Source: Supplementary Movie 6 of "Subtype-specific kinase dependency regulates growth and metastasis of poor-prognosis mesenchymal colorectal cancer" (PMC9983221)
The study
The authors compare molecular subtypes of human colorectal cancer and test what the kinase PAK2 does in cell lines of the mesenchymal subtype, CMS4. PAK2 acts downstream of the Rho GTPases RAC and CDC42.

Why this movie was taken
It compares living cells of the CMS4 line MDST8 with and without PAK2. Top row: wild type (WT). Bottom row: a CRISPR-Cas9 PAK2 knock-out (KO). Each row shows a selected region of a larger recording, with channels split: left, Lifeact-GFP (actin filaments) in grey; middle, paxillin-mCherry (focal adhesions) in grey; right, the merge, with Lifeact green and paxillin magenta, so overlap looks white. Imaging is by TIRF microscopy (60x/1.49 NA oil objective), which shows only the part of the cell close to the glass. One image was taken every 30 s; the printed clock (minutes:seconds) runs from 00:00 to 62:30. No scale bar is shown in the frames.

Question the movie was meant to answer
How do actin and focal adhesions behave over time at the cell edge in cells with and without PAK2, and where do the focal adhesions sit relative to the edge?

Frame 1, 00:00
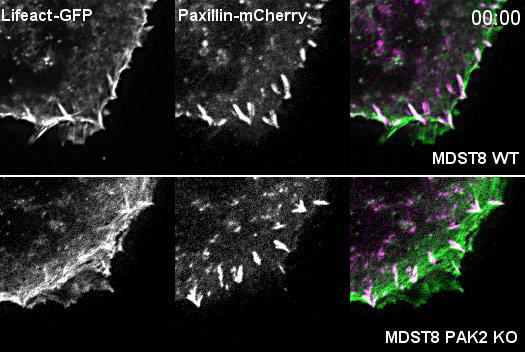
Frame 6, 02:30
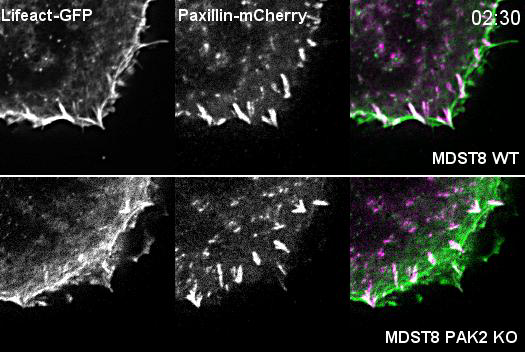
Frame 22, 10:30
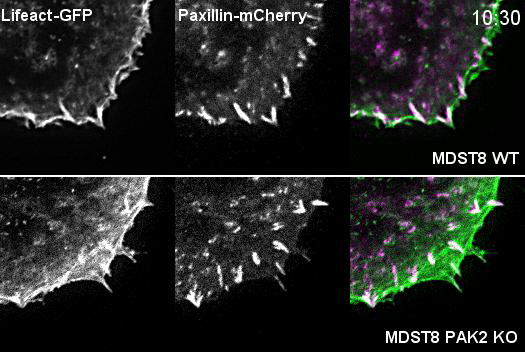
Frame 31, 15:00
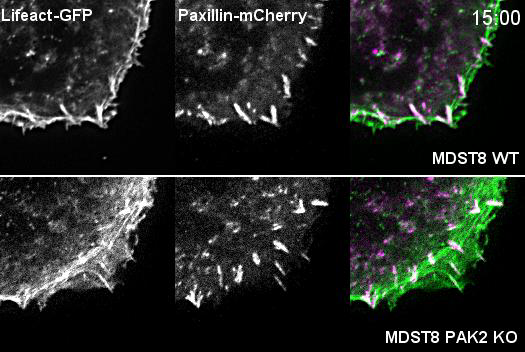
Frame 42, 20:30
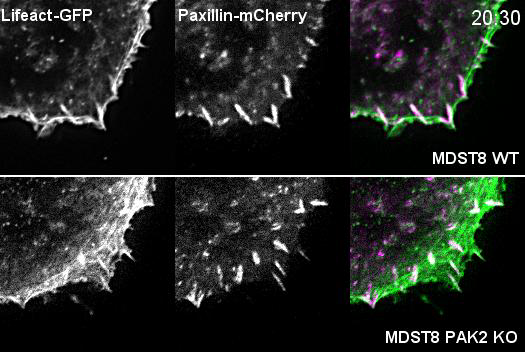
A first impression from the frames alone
Opposite adhesion trends: WT lower-rim adhesions go from few and long to more numerous and short as the rim flattens, while KO edge adhesions lengthen. Seen: early WT frames show a few long, oblique paxillin streaks with actin prongs running inward and deep scallops between them. By about 45:30 to 62:30 the same rim carries shorter, closer paxillin spots, most inward prongs are gone and the edge is straighter. One adhesion loses its inner end near 30:30. Over the same hour the KO young adhesions gain length at their inner ends. Inference: the WT rim may be shifting load from a few radial fibres to one tangential cable held by many small contacts, and PAK2 might favour loss of adhesion at the inner end. With one cell each, this could equally be a local drop in tension or a difference in cell state.

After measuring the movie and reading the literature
Some edge adhesions shorten from their inner ends
In one normal colon cancer cell, three of seven established attachment sites followed along one stretch of edge lost their inner part while their outer tips stayed within three pixels of where they were, but one wild-type field and one knock-out cell cannot show whether the missing gene matters.

Adhesions anchor actin bundles; loaded ones tend to grow inward and unloaded ones dissolve. The first reader saw wild-type rim adhesions shorten while young PAK2-knock-out adhesions lengthened, and suggested that PAK2 might favour loss at inner ends.

What could not be tested comes first: there are two WT cells and one KO cell in this line, no rescue, no force and no myosin signal. A PAK2 effect can be neither shown nor excluded.

The shortening is real but selective. After drift correction, three of seven established WT adhesions lose their inner part: 25.8 to 11.0, 26.0 to 9.5 and 24.5 to 15.0 px, with outer ends moving 1-3 px. One vanishes, one shrinks a little, and the two corner adhesions do not shorten overall. The rim straightens. The claimed rise in number depends on threshold.

In the full field the inner-end bias belongs to this region: 8 of 10 shortening adhesions are inner-led on this cell's lower and right edge, against 18 of 43 elsewhere in WT (10 min, middle threshold; other thresholds agree). Actin clearly fades before paxillin in two of four inner halves followed; in the other two the order depends on the measure. The surviving parts overlap the edge actin. Release of an inward bundle is a plausible cause, but untested.

The genotype contrast is partly a comparison of ages. Four of four followed young KO adhesions grow inward, but so does a newborn WT one, and three of six older KO adhesions shrink.

Several measurements go against a purely regional reading. Linked WT adhesions shorten more than KO ones (median -0.86 against +0.04 px per 10 min), also outside the rim (-0.58), and Hutu-80 points the same way (-2.34 against -0.54). Inner loss over 3 px is commoner in WT (26/208 against 9/182). The lengthening on the WT cell's far side appears in the five longest adhesions but not in linked medians. Bleaching may contribute. I put regional remodelling at 60% and a PAK2 contribution at 22%.

The paper does not describe adhesion length in the passages read. Its Fig 4E kymograph appears to cross adhesion D and shows the narrowing, and Fig S3C prints these ROIs every 10 min. The nearest opened paper, PMC3767655, shows actin disarray before paxillin loss under Rho-kinase inhibition. What remains is spontaneous inner-part loss in three adhesions of one cell: a small new case of known behaviour.

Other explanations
1. PAK2 promotes adhesion shortening, perhaps at inner ends. For: the WT-more-than-KO shortening above, in both cell lines; MDST8 inner loss over 3 px 26/208 WT versus 9/182 KO (10 min, fraction 0.35), and 0.26 of 93 versus 0.10 of 83 (20 min); still 16/72 in WT outside this region (20 min). Against: adhesions within a cell are not independent; among shorteners the inner-led share is similar (26/53 WT, 12/25 KO); WT bleaching; 1 KO cell per line. About 22%.
2. Load moves from radial fibres to one cable with MANY small contacts. For: inner actin fades, rim straightens, retained segments overlap the rim. Against: number not robustly up; no force measured. About 10%.
3. Bleaching or focus as whole cause. Against: one-ended loss, bright outer part, growing neighbours. About 5%; it may inflate WT shortening.
4. Stage drift as whole cause: excluded by registration. Remaining 3%: other.

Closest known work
Nearest opened: PMC3767655 (in part). Rho-kinase inhibition gives disarray of adhesion actin, then paxillin loss with tau about 16 min. Same: actin before paxillin on a minutes scale (2 of 4 here). Differs: drug-induced; the passages retrieved do not resolve inner and outer ends.
PMC12642665 (in part, a check, preprint): distal anchoring with inward growth, and disassembly once stress-fibre contractility relaxes. Same: inner-end growth. Differs: predicts proximal tugging; here outer ends stay within 1-3 px.
PMC12386929 (in part): myosin inhibition shrinks adhesions, small ones at edges. Differs: drugs.
PMC3136503 (in part): adhesion birth and death positions.
Abstracts only: PMC6639384, PMC7841166, PMC4106786.
Left as new: spontaneous inner-part loss with a retained outer part, in 3 adhesions of 1 cell; not found in limited searches.

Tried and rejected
Rise in number: threshold-dependent. My earlier statement that the opposite WT side and the WT neighbour lengthen: holds only for the five longest objects and is not borne out by linked tracking, so narrowed. My earlier claim that actin usually goes first: narrowed to 2 of 4. My earlier near-exclusion of a PAK2 effect: withdrawn after a check. Idea that old WT adhesions lose inner and old KO outer ends (a check overlay): not borne out in full fields. Mean length in the raw ROI is confounded by specks and merging. A check crashed on Hutu-80, rerun in 19. The output of a check was cut before KO at 20 min, so that KO figure is from a check at one threshold only. Tracker values after B2 vanished and before N formed are not used.

